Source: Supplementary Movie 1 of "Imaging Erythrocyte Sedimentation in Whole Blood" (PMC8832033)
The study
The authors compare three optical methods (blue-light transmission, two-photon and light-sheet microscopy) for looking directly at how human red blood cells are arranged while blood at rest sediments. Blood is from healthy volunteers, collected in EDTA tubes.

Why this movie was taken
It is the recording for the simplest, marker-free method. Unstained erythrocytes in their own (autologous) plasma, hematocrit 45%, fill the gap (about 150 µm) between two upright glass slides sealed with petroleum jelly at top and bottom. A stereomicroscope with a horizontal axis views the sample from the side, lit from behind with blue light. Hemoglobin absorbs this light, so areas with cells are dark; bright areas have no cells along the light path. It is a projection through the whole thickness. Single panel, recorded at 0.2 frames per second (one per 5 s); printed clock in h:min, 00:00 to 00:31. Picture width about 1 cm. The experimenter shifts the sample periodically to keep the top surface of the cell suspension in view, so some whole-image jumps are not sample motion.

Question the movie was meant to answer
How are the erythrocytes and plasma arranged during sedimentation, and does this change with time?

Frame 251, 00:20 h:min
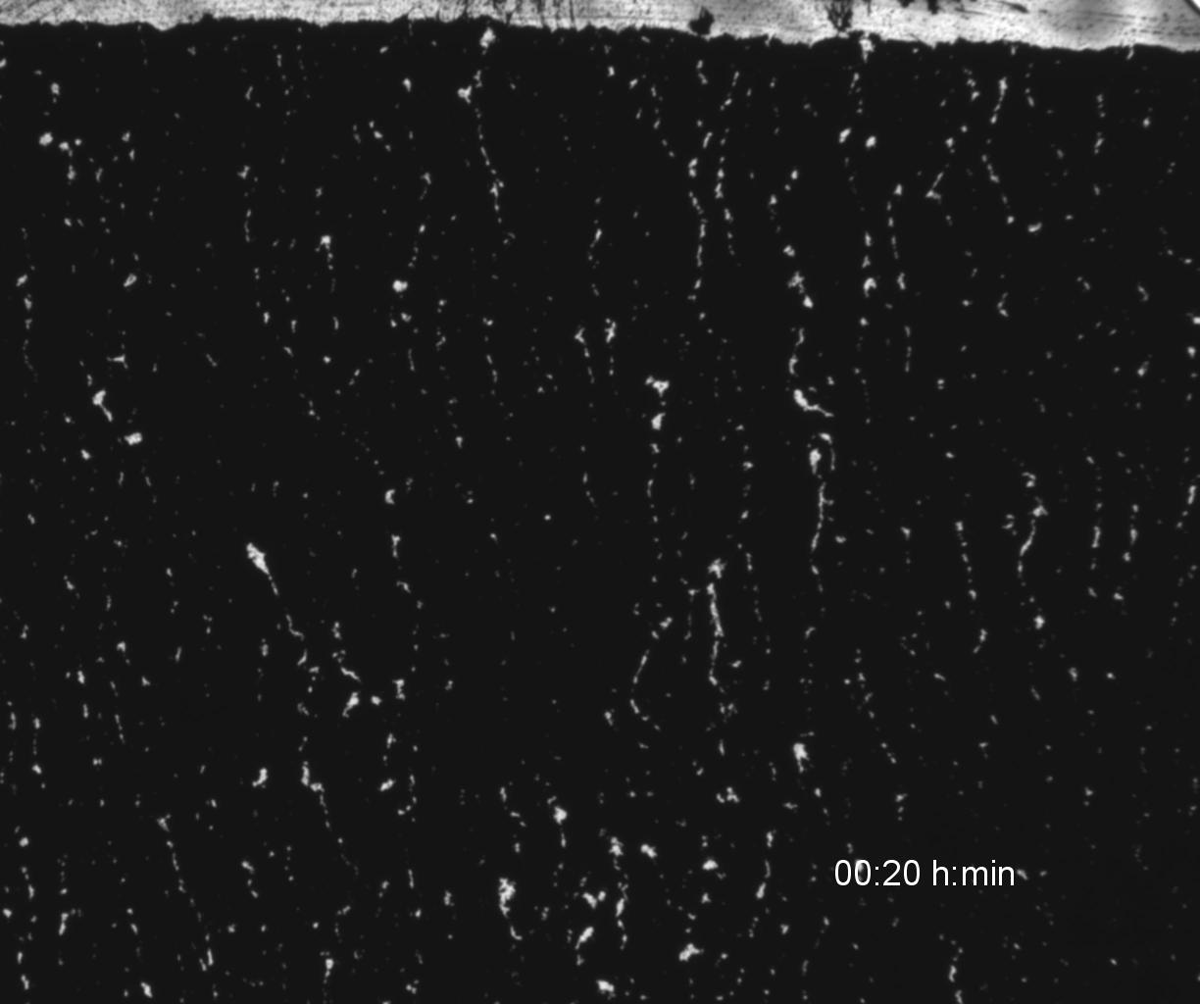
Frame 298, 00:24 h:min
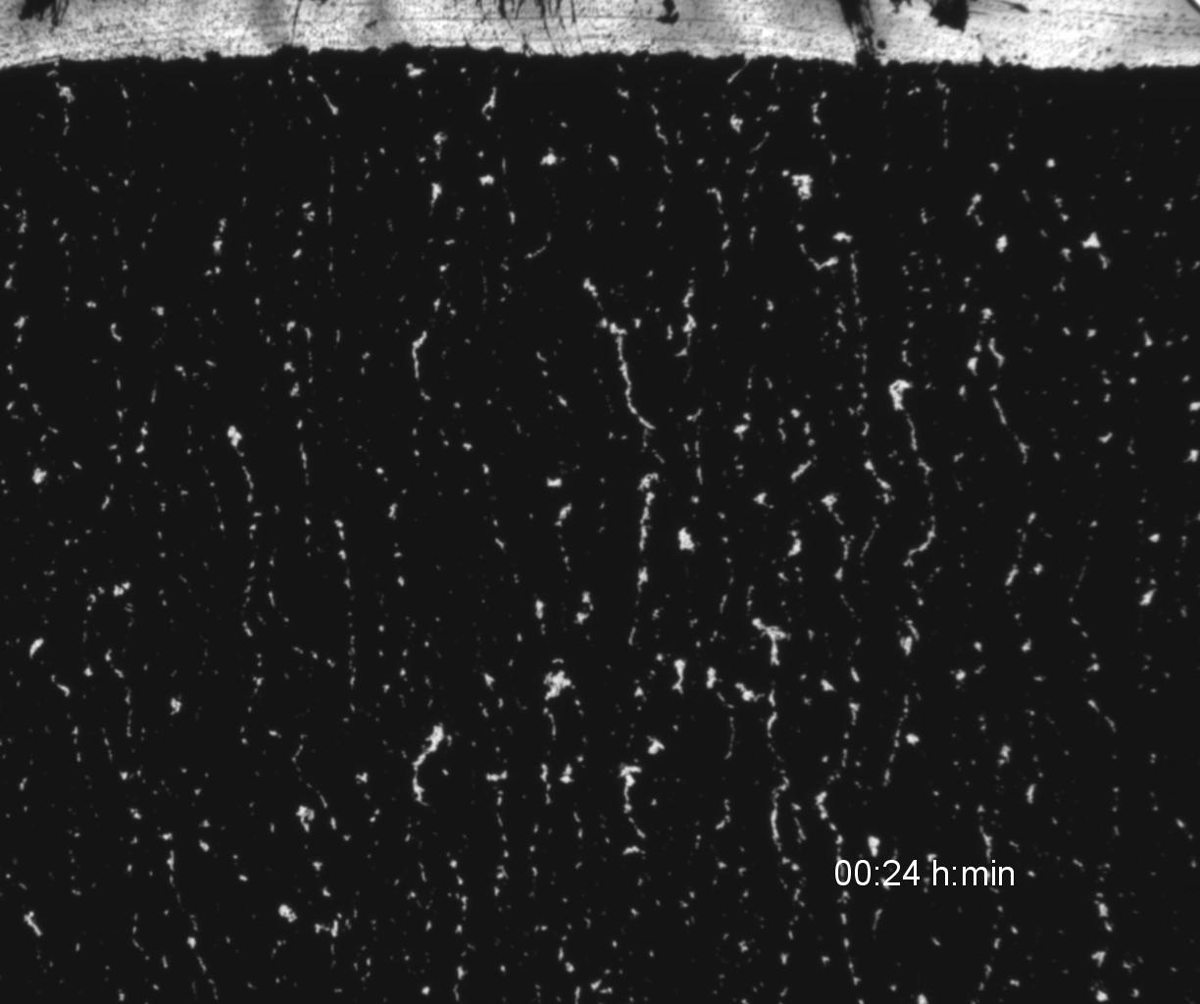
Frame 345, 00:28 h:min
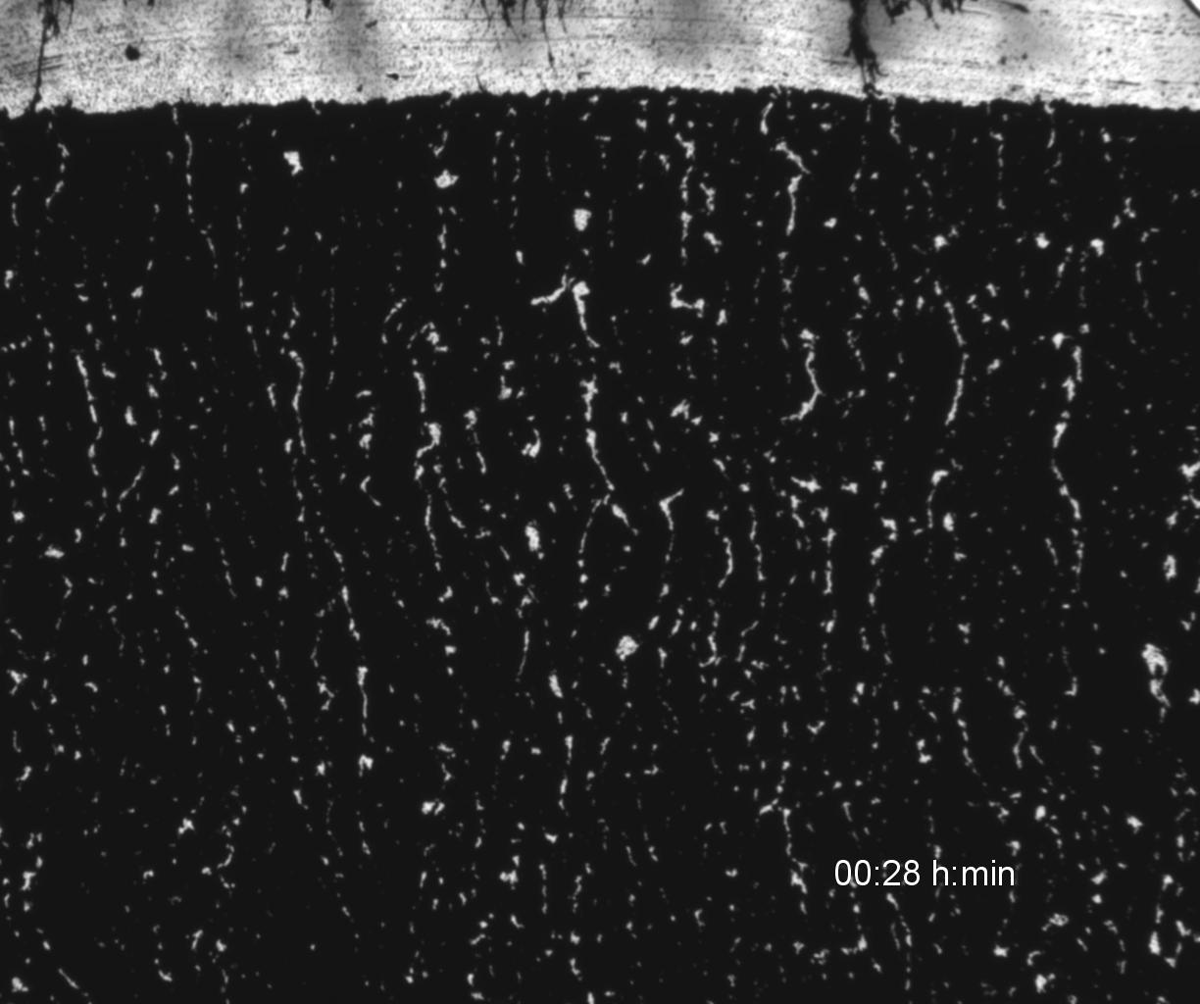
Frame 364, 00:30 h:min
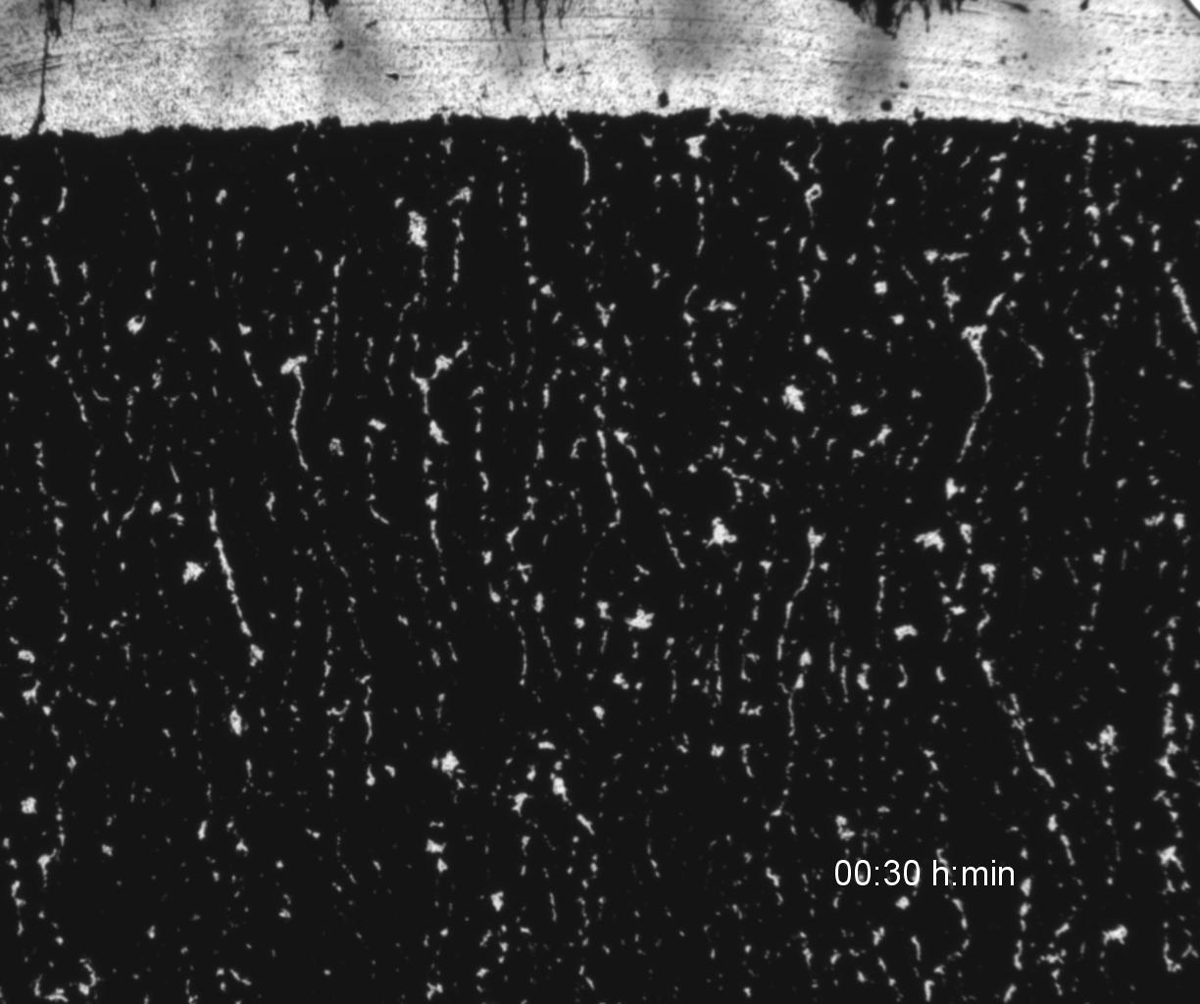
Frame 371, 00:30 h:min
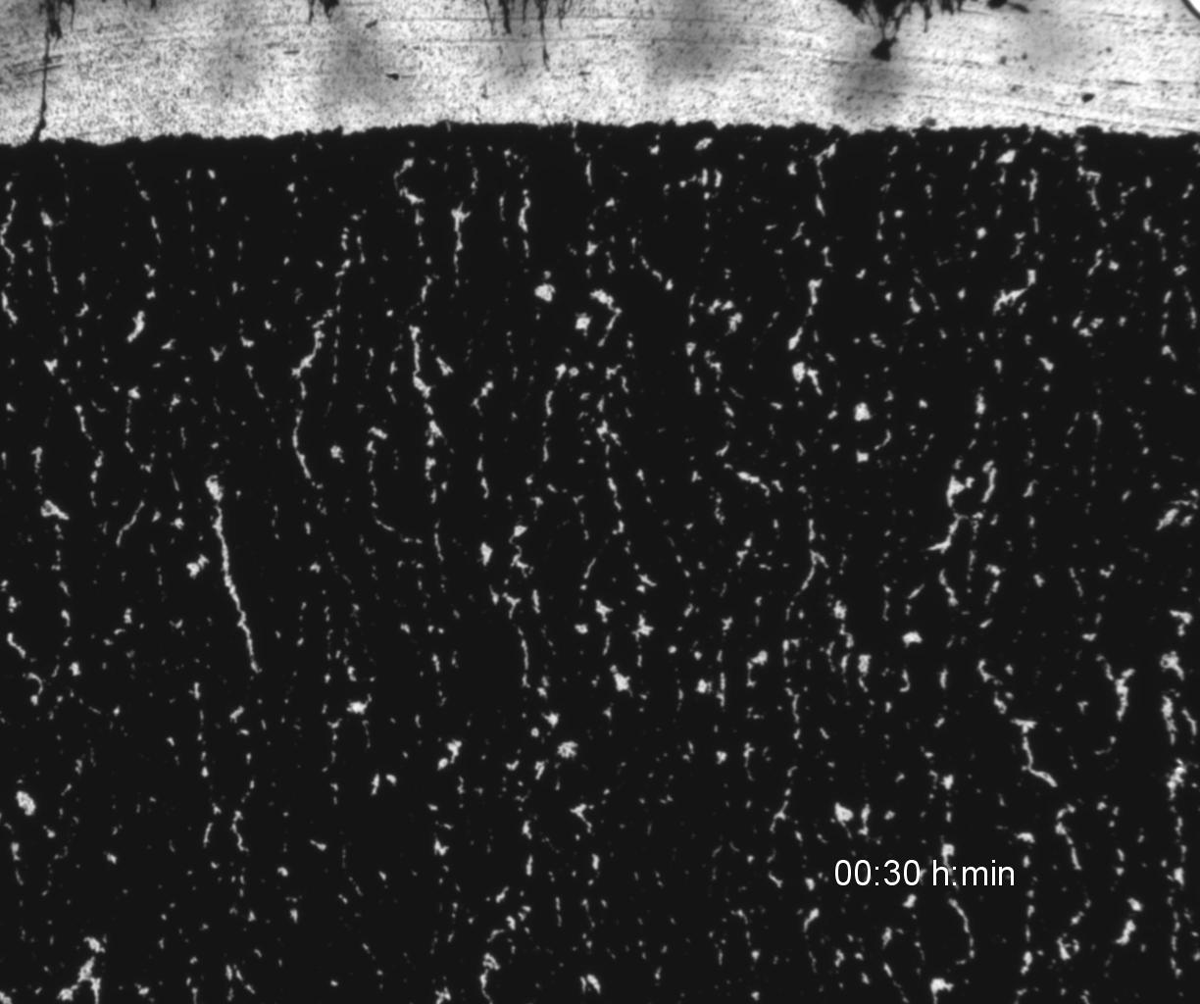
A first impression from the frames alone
The surface speeds up, but shortening of the visible network does not. Measurements in the notes give surface sinking of about 1, then 1.5, then 2 µm/s, and deep-gap sinking of about 0, then 0.6, then 1.3 µm/s. The difference, which is the vertical shortening of the visible upper network, stays roughly constant or falls (about 1, 0.9, 0.7 µm/s). The usual reading, that growing channels let this network collapse faster, would predict faster shortening here. The acceleration may instead come from cells below the view, from fading of the early upward drift, or from a body of blood starting to slide down as a whole. Deep gaps may rise relative to the cells, so the differences are approximate.

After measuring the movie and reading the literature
Settling blood: sideways flow confuses its vertical shortening
In one recording of blood settling in a thin glass chamber, the top surface and the tracked gaps below it gain almost the same downward speed, so the visible part shortens no faster, but it is also spreading sideways, so this shortening cannot be read as compaction of the cells.

When blood stands, its red cells link into a weak gel that sinks while plasma escapes upward. The first reader noticed that between 20 and 31 minutes the surface sank faster and faster, while the visible upper part did not shorten faster, and argued against faster collapse of that part.

Three limits come first. The trackable features are plasma gaps, not cells. The chamber's bottom and edges are out of view. There is one such recording. No compaction rate of cells can be tested here.

The observation holds. After the reposition at frame 251 the glass stays still. The surface goes from 0.91 to 1.97 µm/s, and deep gaps from about -0.5 to +0.7. Surface minus deep is 1.45, 1.10 and 1.28 µm/s, with no significant change, and rises in 4 of 13 columns. One tracking measure rises slightly. The reader's deep speeds were about 0.5 too high and the suggested fall is not established.

The gain in sinking speed is nearly the same everywhere: 101 of 107 windows sink faster late than early, by 1.05 µm/s on average at shallow depth and 1.25 deep, against 1.09 at the surface. The upper gel thus speeds up almost as a block. The pictured chamber is about 5.5 cm tall, so ordinary settling with most compaction below the view is the likeliest cause. That is inferred; sliding of the whole body would look the same.

What the reader missed is sideways motion. The gap field spreads in 13 of 13 rows early and 10 of 13 late, at least as much as it shortens on average, by three methods. Before frame 250 the two nearly cancel, as in a fluid rising and turning outward. Vertical shortening is therefore not a measure of compaction here.

I first thought that this fading flow explained the speed changes. A direct test went against that: the gain grows with depth by only 0.054/mm, where the loss of spreading predicts 0.11 to 0.17. Hidden faster compaction is also weakly supported: area change moves towards zero, but its interval includes zero and only the left half shows it. Neither is refuted. Some bright bodies also climb through the finer pattern.

The speed-up itself is ordinary: it appears in Movie 2, the paper's tall tubes, and as delayed gel collapse in PMC8067274. In the two-photon cuvette sideways spreading is absent in a much smaller view. What is left is a measured displacement field and a caution. Labelled cells over the full chamber would decide.

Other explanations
(1) Fading upward drift or recirculation as main source of the speed-up. For: the field was a rising fan and spreading fell in 10 of 13 rows. Against: gain nearly uniform from surface to deep gaps, depth slope too small; it cannot by itself account for the surface gain. 0.2.
(2) Whole body sliding down (slow leak or end-seal movement). For: the gain is near uniform. Against: no glass drift; sealed ends; a speed-up is expected anyway. Not separable from plug-like settling with this view. 0.15.
(3) Faster compaction in view hidden by lateral flow. For: area change moves towards zero, -0.12 (CI includes 0) or -0.16 by tracking. Against: only the left half shows it (+0.100 to -0.060); the right does not (+0.170 to +0.174); surface minus deep rose in 4 of 13 columns. As a main contributor 0.15; not refuted.
(4) Gaps climb through the cells. For: some large bright bodies rise through the finer pattern; area change mostly positive. Against: does not by itself give coherent spreading. Contributor 0.4 (may coexist with the others).
(5) Stage motion or measurement artefact: excluded after frame 251; 0.03.

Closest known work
Nearest opened: PMC8067274 (passages): delayed gel collapse, little sinking at first, then cracks that enhance upward plasma flow; maximal speed from Darcy's law and channel height. Same: delayed speed-up with channels. Left as new: a displacement field within the gel, showing near-uniform gain in speed and sideways spreading in one thin chamber. PMC8832033 (source, opened): same movie, qualitative. PMC4457804 and PMC10355138 were seen only as search entries. Pribush 2010, Derec 2003 and Senis 2001 are cited there but were not read. Eight searches found no displacement field in settling blood; this is not proof of absence.

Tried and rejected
My first reading, that fading recirculation accounts for the speed changes and may hide rising compaction, was weakened by a check and is now a rival. An early depth table suggested a 40% fall in surface-minus-deep; the common-grid repeat did not. Near-surface windows in a check mix scratches and gaps. Synthetic shifts in a check were recovered to about 0.1 px vertically. Tracking in frames 90-130 is too sparse and disagrees with correlation (dV/dy -0.121±0.212, sum +0.284±0.160). A less filtered correlation gave steeper changes (dV/dy -0.149 to -0.075). Movie 3 frames 67-96 and the surface fit of 152-178 (-0.20) were not relied on.

